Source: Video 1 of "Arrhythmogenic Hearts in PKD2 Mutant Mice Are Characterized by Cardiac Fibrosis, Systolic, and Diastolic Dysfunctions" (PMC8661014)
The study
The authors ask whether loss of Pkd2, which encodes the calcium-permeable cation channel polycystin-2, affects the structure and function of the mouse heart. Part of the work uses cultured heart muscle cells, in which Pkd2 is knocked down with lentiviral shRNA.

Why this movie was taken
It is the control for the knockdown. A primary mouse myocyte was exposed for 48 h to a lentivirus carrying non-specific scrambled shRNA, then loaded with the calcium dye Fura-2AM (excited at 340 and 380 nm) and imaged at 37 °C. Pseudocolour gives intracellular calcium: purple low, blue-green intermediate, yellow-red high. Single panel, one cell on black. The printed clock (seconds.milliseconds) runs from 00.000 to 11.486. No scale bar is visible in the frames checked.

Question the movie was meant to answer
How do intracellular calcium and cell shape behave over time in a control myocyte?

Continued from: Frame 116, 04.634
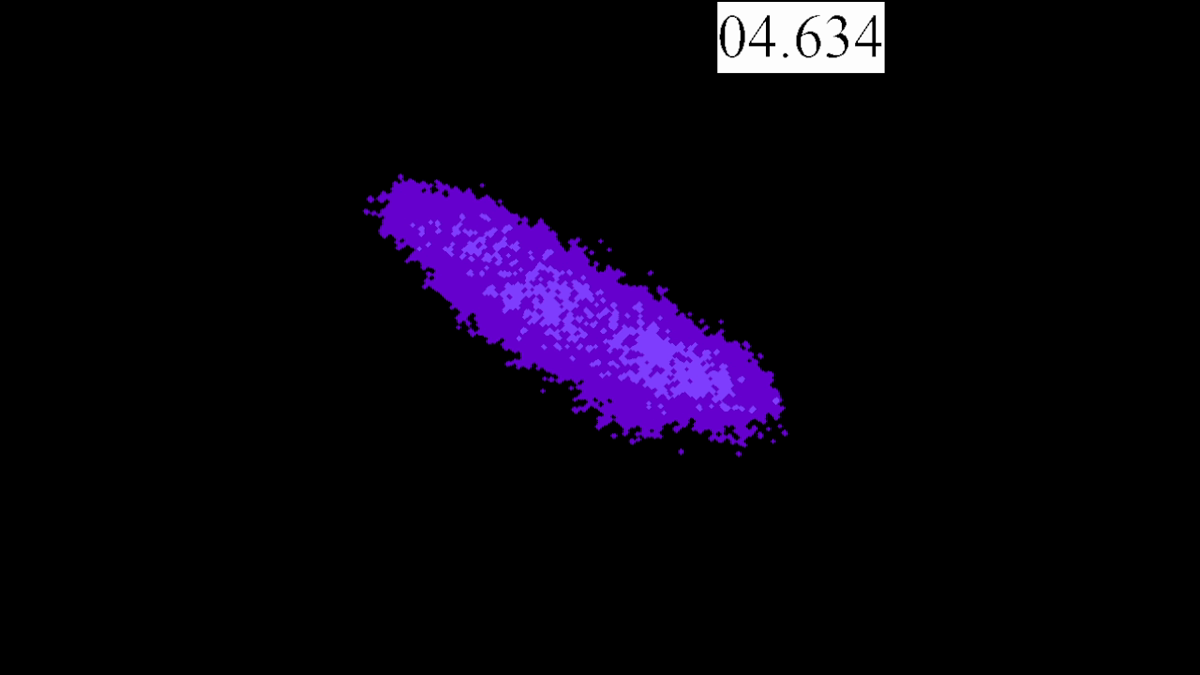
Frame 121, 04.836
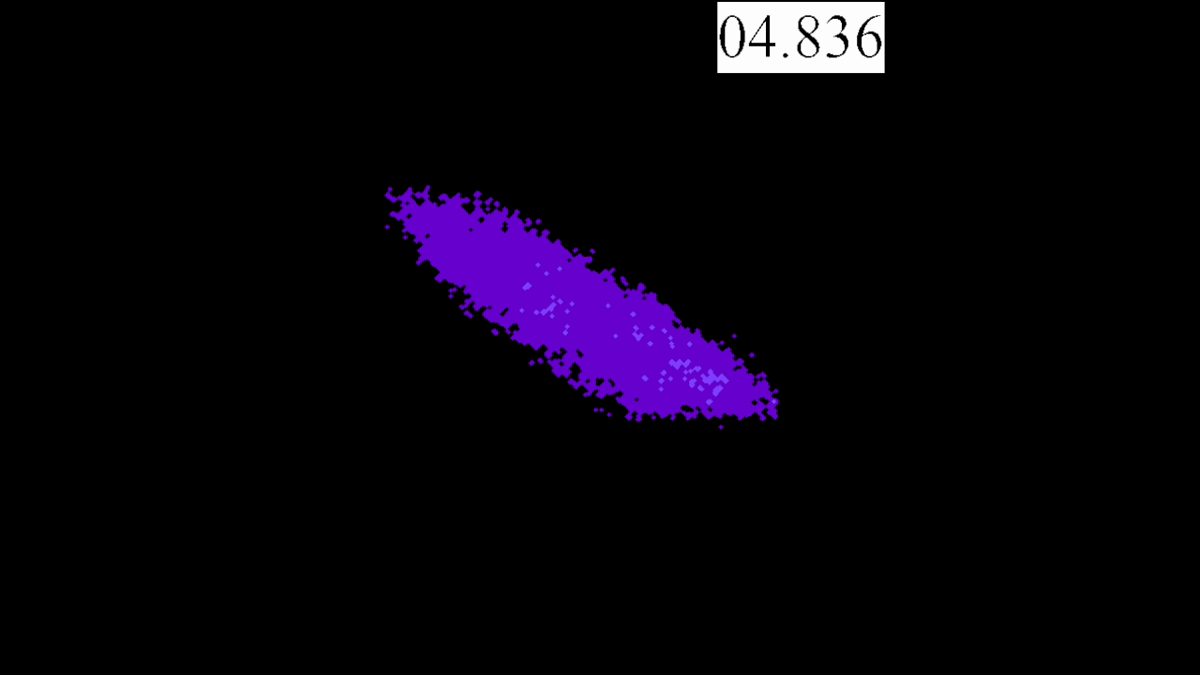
The myocyte remains in diastole, with no sign of a new calcium release. Fura-2 stays at its post-transient resting level almost everywhere, and the slightly higher spots in both central regions thin to a scatter within 0.2 s. The outline loses about a fifth of its area at the same moment, so both changes are better read as a brief loss of dye signal than as a fall in calcium. SERCA and the sodium-calcium exchanger are probably still holding calcium close to balance.

The cell's outline is about 3–7% shorter, depending on how the ragged tips are counted, with most of the loss at the tip farther from the more persistent central spots. This is not convincing contraction: the cell is also about 16% narrower, whereas a shortening myocyte should thicken, and calcium has not risen first. Dim, thin margins dropping below the display threshold fit better, as gaps along the flanks suggest. Thickening in depth or a focus shift remains possible.

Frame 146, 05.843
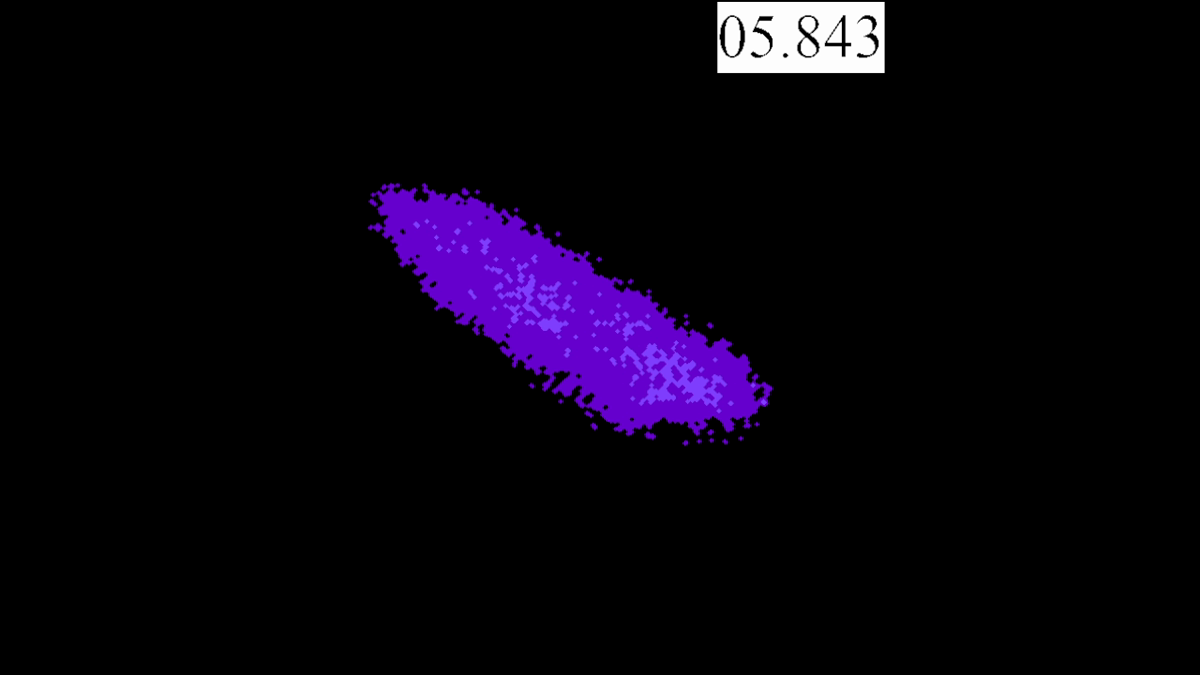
The myocyte stays in diastole, with no new calcium release: Fura-2 remains in the low range throughout, and the slightly higher central spots thicken, thin and thicken again within the second. Both regions change together and return by 05.843 to about the extent seen at 05.037, and the outline grows and shrinks with them. This fits fluctuating dye signal better than local sparks or steady creep in calcium. Resting release, leak and entry are therefore probably close to balanced by SERCA and the sodium-calcium exchanger.

Calcium has stayed near this baseline for about 2.8 s by the clock, and no second transient has appeared some 4.7 s after the first began. If this cell is beating or paced, its cycle is slow. The long quiet phase alone does not exclude aliasing, since a slowed replay of fast beats would also include diastole.

Between 05.037 and 05.239 the cell slides along its own axis by about 2% of its length and stays there. Both tips move the same way, and a small bright spot at one tip moves with them, so the end that seems to draw in is displaced, with no contraction. A cell loosely held at its ends could slip like this, but movement of the dish would look the same.

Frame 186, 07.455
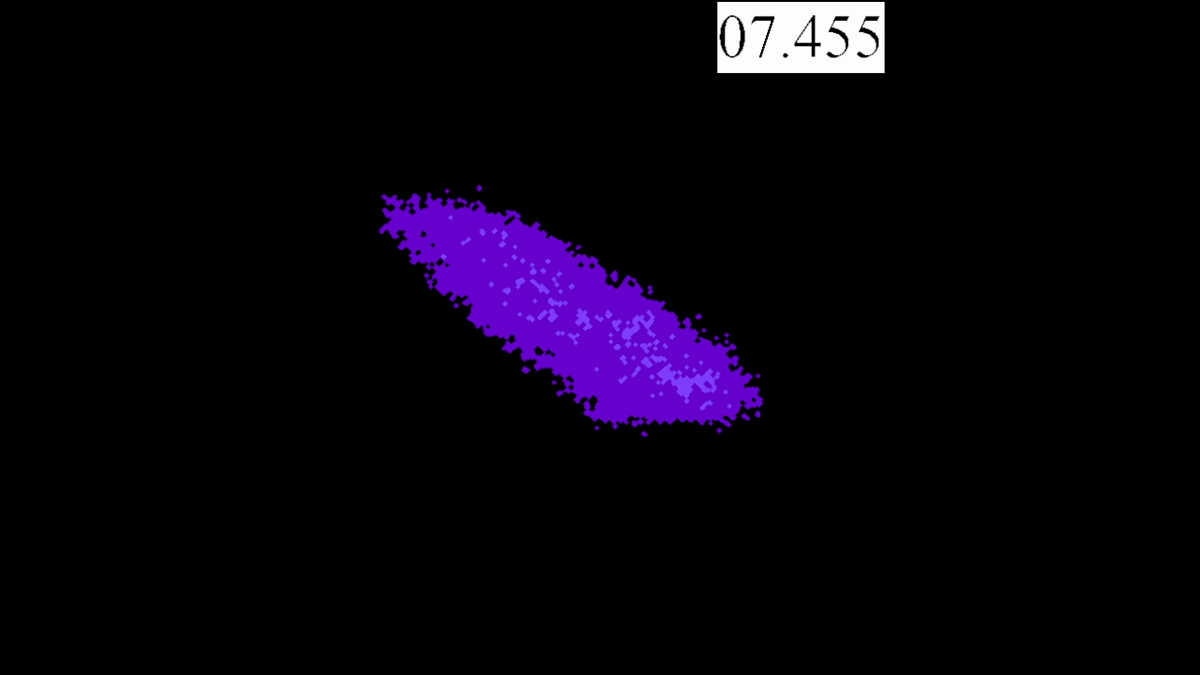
The myocyte is still in diastole and has not released calcium again: Fura-2 has now stayed at its post-transient level for about 4.4 s. That is long enough to make this its working resting level, slightly above the one it began with, with leak and entry matched by SERCA and the sodium-calcium exchanger. By the clock, any regular beat would be more than 6 s apart.

The higher central spots briefly spread into an axial band at 06.045, then recede to a scatter by 06.851. The tips never rise, and the outline is fullest when the band is widest and ragged when it thins. Changing total dye signal explains both, so this is not a failed beat. It is also the opposite of the 380 nm masking I proposed at 01.813.

The cell now seems to be shortening slowly. It is about 5% shorter and 5% wider than at about 04.0, when its outline covered the same area, and dimming margins should have narrowed it as well. The bright spot at one tip also lies closer to the cell's middle. Calcium has not risen, so this is no beat; a small rise in resting tension or loosening of an attached end could do it.

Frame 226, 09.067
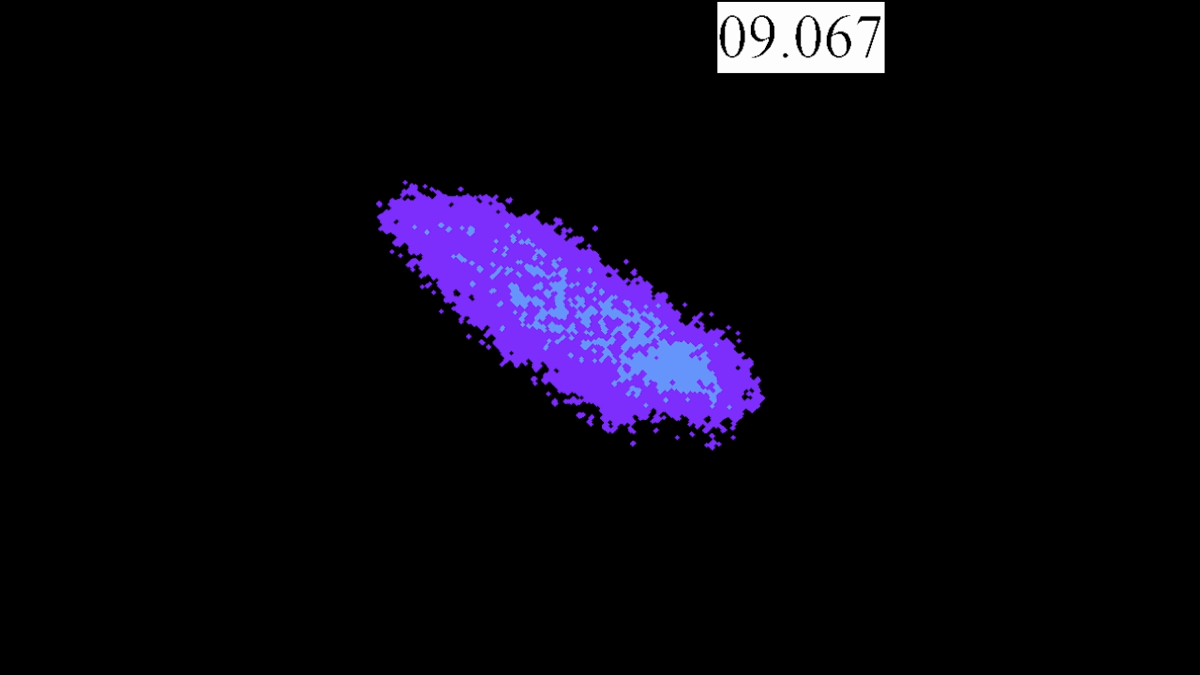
The myocyte has left its resting level: Fura-2 rises one step along the whole cell, both tips included, between 08.866 and 09.067, with the central regions one step higher still. Earlier fluctuations spared the tips and never changed the body of the cell, so this is probably a genuine cell-wide rise. The central spots thickened at 08.463 and thinned again by 08.664, so no steady creep leads into it.

This could be the foot of a second transient, with a new excitation opening L-type channels and ryanodine receptors throughout the cell. No front is visible, though a wave could have crossed between samples. It would follow the first rise by nearly 8 s by the clock. However, the level only matches the one the cell passed through at 02.821 while clearing its first load, so a shift in resting calcium or ratio baseline remains possible.

Length is within about 1% of its value at 07.455, still short of the opening length, so no new contraction accompanies the rise yet. The central regions keep their offset as the cell rises, again favouring a fixed source.

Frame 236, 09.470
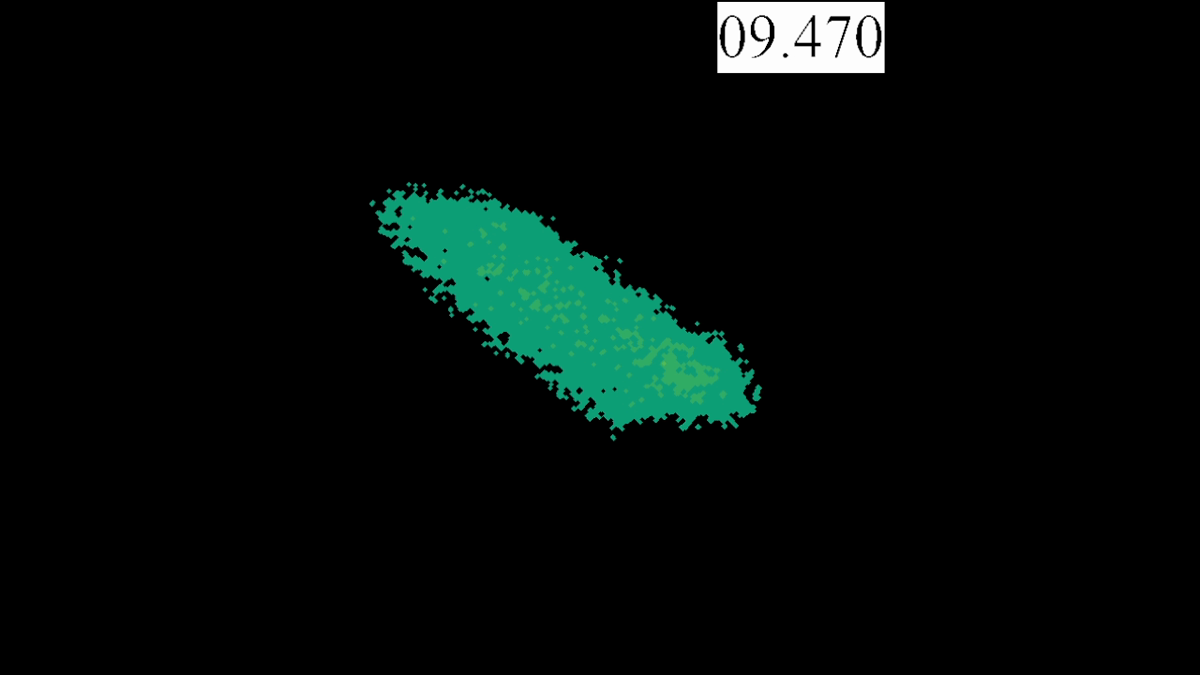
The myocyte is in a second calcium transient: Fura-2 climbs from the low range at 09.067 through lower-intermediate at 09.269 to mid-intermediate now, from tip to tip without a front. This resolves the doubt at 09.067, because the rise now far exceeds baseline drift. Release through ryanodine receptors throughout the SR, probably triggered by a new excitation, is again outpacing SERCA and the sodium-calcium exchanger.

The climb resembles the first, spread over several samples, and starts nearly 8 s after it by the clock. About 0.6 s after the last resting sample the cell reads the same level both times. Repetition makes a chance mix of unrelated beats unlikely and suggests a reproducible cycle. It does not exclude fast regular beats sampled slightly out of step, which would also replay slowly every several seconds.

A twitch is still not established: the outline shortens by about 5% at 09.269 and regains most of it by 09.470, but it narrows and widens at the same time, as fluctuating margins would. Narrowing also accompanied part of the first rise, so masking by falling 380 nm-excited signal regains some support. The central regions keep their offset, though more patchily.

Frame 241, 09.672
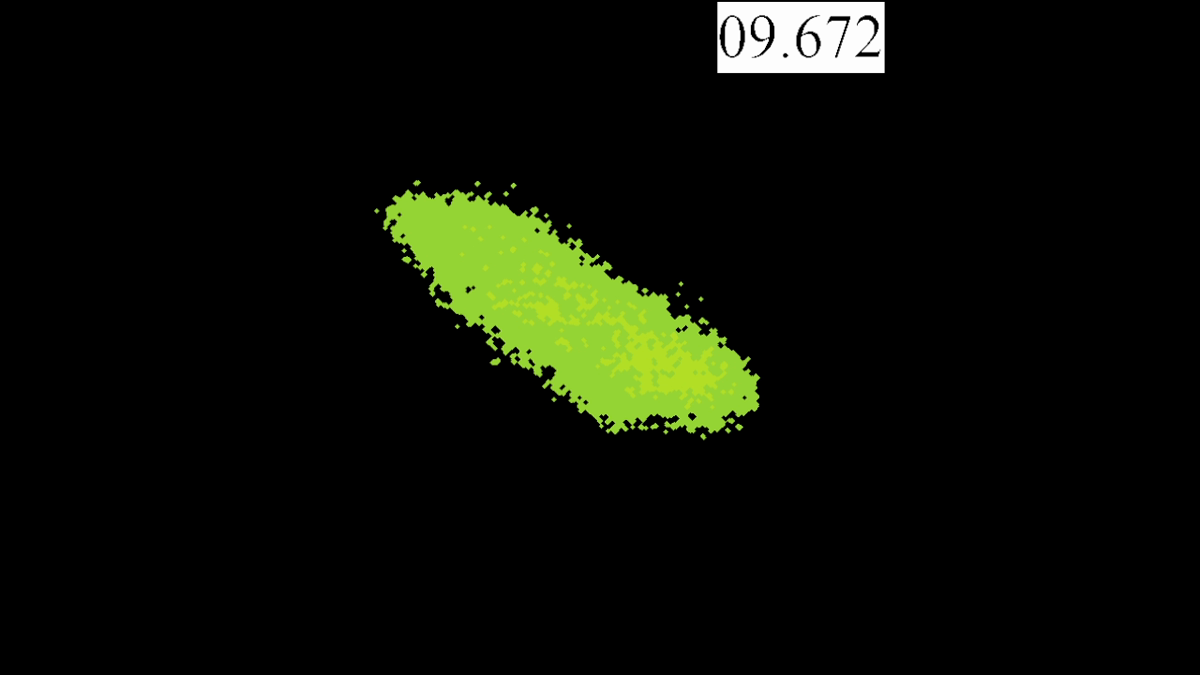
The myocyte's second calcium transient is still building: Fura-2 jumps from mid-intermediate to just below the high range, evenly from tip to tip with no front. Ryanodine receptor release, with any surface entry, is probably still outpacing SERCA and the sodium-calcium exchanger throughout the cell.

The cell retraces its first climb closely. It reaches this level about 0.8 s after its last resting sample, as it did the first time, and takes the same large step over the last 0.2 s. Only the foot differed, starting lower in the first two samples and then catching up. A reproducible release sequence after a long diastole would give this, and so would regular fast beats sampled slightly out of step. Uneven spacing of the display levels may exaggerate the jump.

Length is unchanged over this step and the cell is about 4% wider, so no twitch follows the calcium. Compared with the opening second, though, the cell is about 9% shorter and 8% wider, the proportions expected of a myocyte that has shortened slowly. The widening with rising calcium weakens the 380 nm masking idea again. Both central regions keep their offset, more broadly now.

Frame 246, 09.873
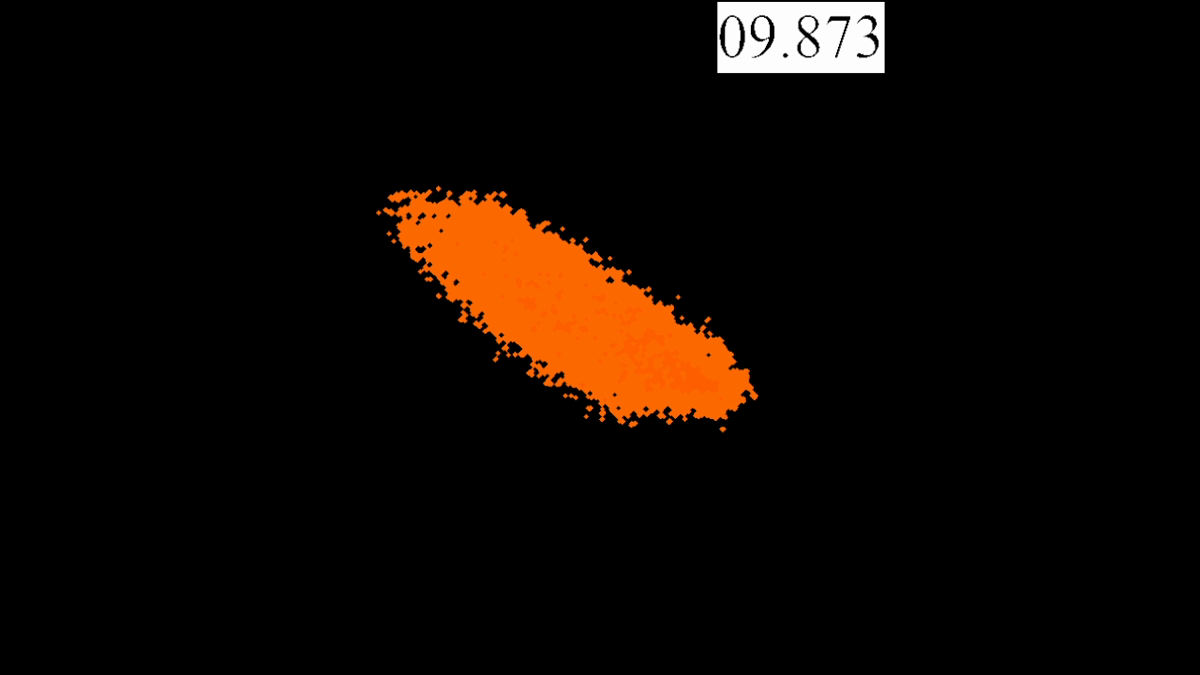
The myocyte's calcium reaches the high range in its second transient: Fura-2 makes another large step within 0.2 s, evenly from tip to tip and with no front. Release through ryanodine receptors, plus any surface entry, is probably still ahead of SERCA and the sodium-calcium exchanger over this interval, though a peak between samples could have been missed.

The cell arrives slightly above the level sampled at 02.015, so the second transient is at least as large as the first on this uncalibrated scale. A store fully reloaded during the long diastole would explain that, without being measured here; sampling nearer the true peak would too. The climb from the last resting sample takes about 1.0 s by the clock, the same as before and slow for one mouse beat, so sampling of faster beats remains possible.

A twitch is again absent: the outline is about 2–4% shorter than 0.2 s ago but also narrower, so the change looks like lost margin. That loss with rising calcium gives the 380 nm masking idea some support back. The central region nearer one end keeps its offset clearly, while the other thins to scattered spots.

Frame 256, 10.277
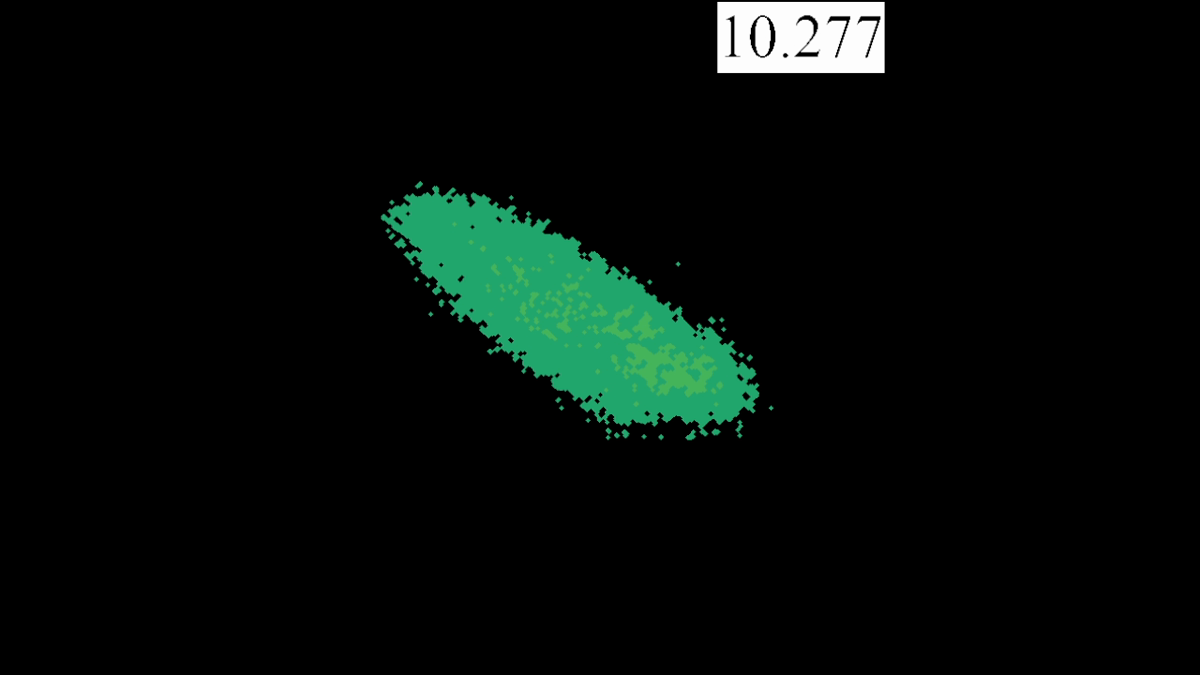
The myocyte is clearing calcium from its second transient: Fura-2 falls from the high range through an upper-intermediate level at 10.075 to mid-intermediate now, evenly from tip to tip. The sampled peak was therefore near 09.873. SERCA and the sodium-calcium exchanger are probably again outpacing release and entry throughout the cell.

The decline starts from a slightly higher peak than the first one, reads the same level 0.2 s later and a lower one at 0.4 s, so calcium leaves the cytosol at least as fast as before. Faster pumping from a higher calcium load would do this, though the difference is only a step or two of a coarse scale. As in the first transient, calcium reads higher 0.2 and 0.4 s after the peak than it did 0.2 and 0.4 s before it. Decay is therefore the slower limb both times, as expected when release is quicker than pumping, but only by a little. Aliasing remains possible on timing grounds.

Relengthening is absent, with length within about 2%, and the flanks do not clearly refill as calcium falls, weakening the 380 nm masking idea. Both central regions keep their offset.

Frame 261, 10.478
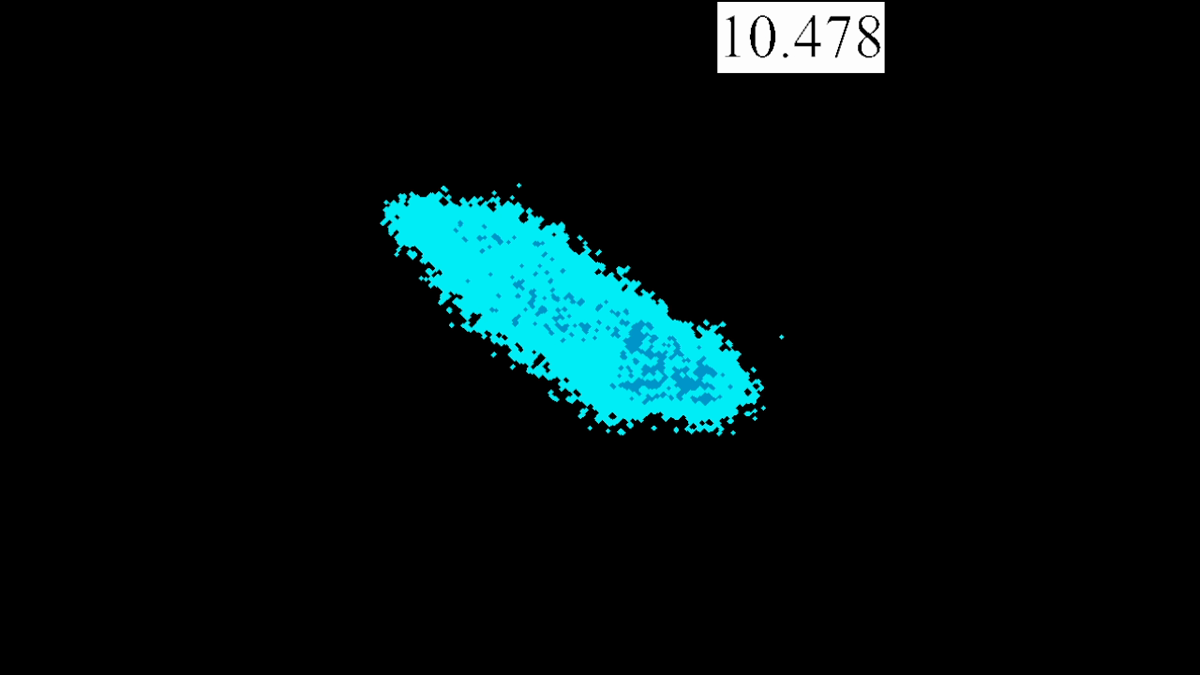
The myocyte is still clearing calcium from its second transient: Fura-2 drops from mid-intermediate to lower-intermediate within 0.2 s, evenly from tip to tip. About 0.6 s after its sampled peak the cell reads slightly lower than it did at the same point of the first transient, so the middle of this decline is a little faster despite the higher start. SERCA and the sodium-calcium exchanger probably still outpace release and entry, but calcium has not yet returned to the diastolic range.

Fura-2 itself may matter for shape. It buffers calcium in mouse heart cells enough to interfere with contraction (PMC5136558), and 5 µM loading cut their fractional shortening by about 80% (PMC10659987). That might help explain why no twitch follows either transient, but it would not readily account for the slow rise. The dye load used here is not stated.

Relengthening is again absent, with length unchanged within edge flicker, so the cell keeps the shorter length it has drifted to. Both central regions remain distinct, the one nearer one end more strongly, again favouring a fixed source over sparks.

